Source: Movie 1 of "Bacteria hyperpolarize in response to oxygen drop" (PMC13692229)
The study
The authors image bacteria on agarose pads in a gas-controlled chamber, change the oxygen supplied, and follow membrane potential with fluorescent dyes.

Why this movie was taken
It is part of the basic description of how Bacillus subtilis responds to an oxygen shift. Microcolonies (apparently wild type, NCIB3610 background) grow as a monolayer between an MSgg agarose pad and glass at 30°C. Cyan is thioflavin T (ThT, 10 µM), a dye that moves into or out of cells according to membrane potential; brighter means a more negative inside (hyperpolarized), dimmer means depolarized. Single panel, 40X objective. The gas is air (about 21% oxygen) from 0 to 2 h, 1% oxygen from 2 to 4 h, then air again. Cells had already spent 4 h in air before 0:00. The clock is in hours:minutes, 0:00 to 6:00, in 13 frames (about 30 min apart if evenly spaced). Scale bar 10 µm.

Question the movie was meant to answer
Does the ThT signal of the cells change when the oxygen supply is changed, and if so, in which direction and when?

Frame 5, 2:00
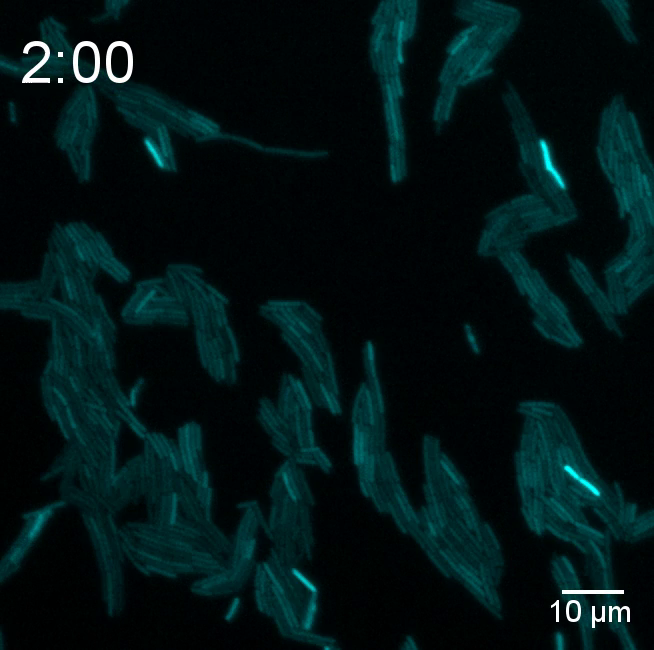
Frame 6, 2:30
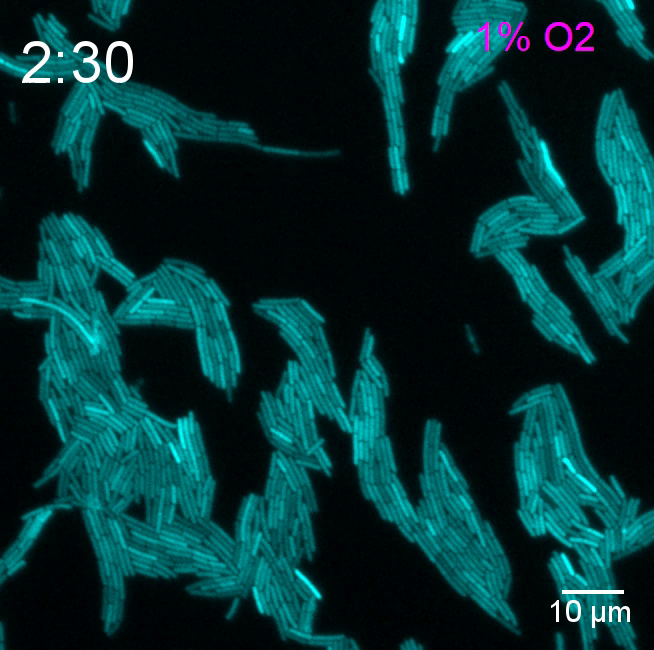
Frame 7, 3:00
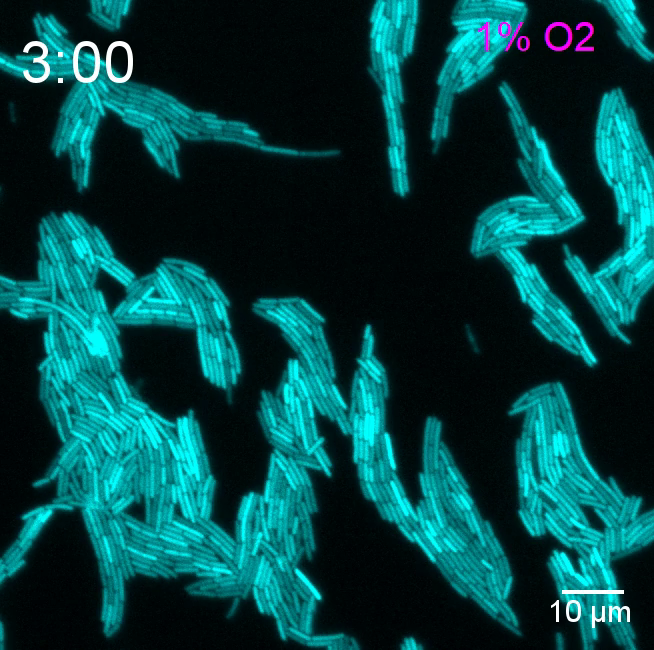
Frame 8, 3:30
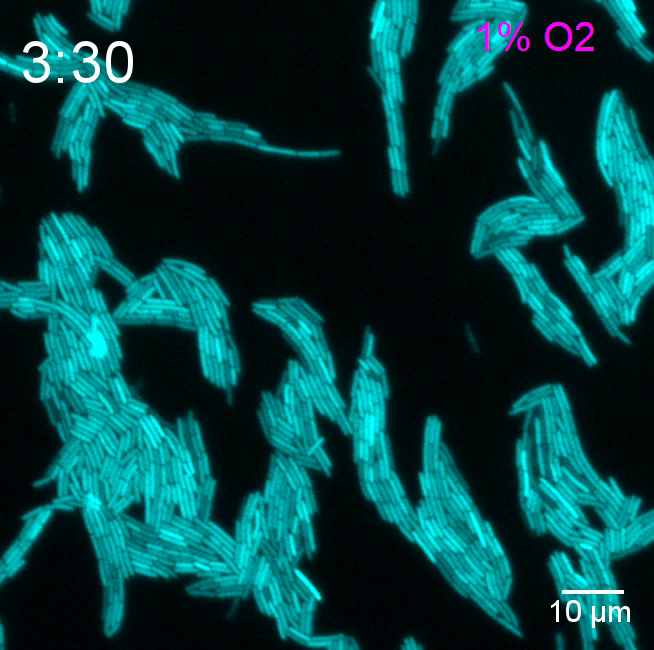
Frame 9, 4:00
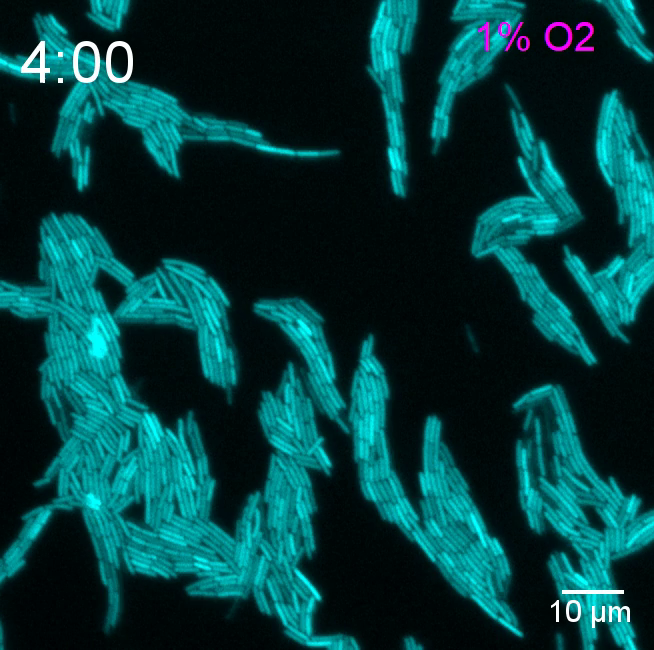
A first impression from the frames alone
Growing cells gain ThT (apparent hyperpolarization) within 30 min at 1% oxygen and hold it for two hours. Seen: ThT reverses its slow aerobic decline, rises about 2.5-fold by 2:30 and about 3.5-fold by 3:00, then stays high to 4:00. Established: losing the respiratory electron acceptor should lower proton export, so simple bioenergetics predicts the opposite sign. Inference: potassium efflux, exchange of pH gradient for voltage, or less proton return through ATP synthase could raise the voltage. A sustained plateau, rather than a spike, suggests a held state. Changed dye binding or export is not excluded.

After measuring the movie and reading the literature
Low oxygen makes bacteria take up voltage dye
When the air around growing Bacillus subtilis is cut to 1% oxygen, all 12 growing colonies in view become about two to three times brighter in a voltage-sensing dye within half an hour and stay bright for two hours, which is the paper's own headline result.

Losing oxygen should slow respiratory proton export, so the simple expectation is a fall in membrane voltage. This movie shows the opposite sign of dye signal, but it contains one uncalibrated dye and no constant-air, uncoupler, pH or mutant arm. What is seen is ThT gain and loss; voltage and mechanism are inferred.

The signal change is clear. All 12 growing microcolonies brightened by 1.4- to 3.0-fold within 30 minutes of the switch to 1% oxygen, and 603 of 613 cell-like objects then exceeded 1.2 times the pre-shift median. Over the phase mask, ThT drifted from 60 to 42 in air, went to 107, 143, 144 and 135 at 1% oxygen, and fell to 33 half an hour after air returned. The first reader's fold changes are right; 'holds' means a broad peak near one hour with about 6% lost by two hours.

Some objects went against the trend. Three of the four largest rods already bright before the shift did not rise, two of them near the display ceiling; one paling cell kept fading and another small object barely changed before dimming. The claim is therefore about growing colonies in this one field, not every cell.

It is not a display or camera effect. Drift and saturation are small, and the paling cell and the background do not follow the bright cells; the paling cell is a single internal control. It is not dilution either: integrated dye rose 2.9-fold in 30 minutes against a 14% rise in covered area, and fell on reoxygenation before area recovered. The biofilm movie shows the same direction in both 5% oxygen periods.

Hyperpolarization is the most likely cause, about 80%. That rests on the paper's text, where two other dyes agree in direction and constant-air, cell-free and valinomycin experiments are described. Potassium release, shrinkage and weaker responses in potassium and redox mutants support potassium efflux as a contributor, but no mutant abolishes the response and growth rate is a confounder. I found no protonophore or cytoplasmic pH test. No main or Extended Data figure could be viewed; both supplements were read and neither shows this experiment.

As a discovery it scores low: it is the paper's title, first Results section and the caption of this movie. The nearest earlier result I opened is raised potential under anoxia in Dinoroseobacter shibae, reversed by air. Nothing in the finding remains new; mechanism, and the contrast with reported depolarization in B. subtilis, stay open.

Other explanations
1. Growth arrest stops dye dilution (about 5% as main cause). For: coverage plateaus from 2:30. Against: integrated ThT rose 2.9-fold in 30 min, while covered area rose 14% by the ThT mask or 4% by a phase mask that omits paler interior cells; on reoxygenation the signal fell 4-fold with almost no area change (140,588 -> 141,151 px).
2. Less energy-dependent ThT export, or altered binding, as ATP falls (about 12% as main cause; possible contributor). For: the paper reports an ATP fall. Against: two other dyes agree in the text. Not tested in the movie.
3. Gas, illumination or display artefact (under 2%). Against: one paling cell and the background in the same frames do not follow; a cell-free ThT control is listed.
4. Exchange of pH gradient for voltage, or less proton return through ATP synthase. Also hyperpolarization, by another route; untested here and not excluded.
5. Cell shrinkage concentrating dye (under 1% alone). For: the paper reports shrinkage. Against: phase area fell only 8% from 2:30 to 4:00, part of it from cells paling.

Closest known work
Nearest: PMC13692229 (opened), the source. Same movie, result and interpretation; nothing in the finding is left as new.
PMC5397407, Kirchhoff & Cypionka 2017 (opened): raised membrane potential under anoxia in Dinoroseobacter shibae, about 2.5-fold more red-stained cells, reversed by air, seen with DiOC2(3) and JC-10. Differs: another species, endpoint suspensions, full anoxia; E. coli and M. luteus did not behave so.
PMC9847958, Hennes 2023 (passages opened): hyperpolarized shell linked to oxygen gradients in gonococcal colonies, then depolarization with potassium influx. Differs: another species, self-made gradients in the passages read.
Arjes 2020, Current Biology (not opened; known by title in PMC7925131, a check, and as cited by the source): B. subtilis depolarization during oxygen depletion, the opposite sign.

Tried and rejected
Display rescaling, drift, saturation, focus and duplicated frames. Dilution and shrinkage. Edge-only response: edge/interior ratios do not single out edges. Local-density dependence within the field: rho 0.08 for relative rise, 0.38 for absolute rise; pixels are not independent and glow inflates the latter, so not claimed. 'Every cell rises' was dropped because three already-bright rods, one paling cell and one other small object did not. Searches for an earlier B. subtilis report of hyperpolarization on an imposed oxygen drop found only the source.

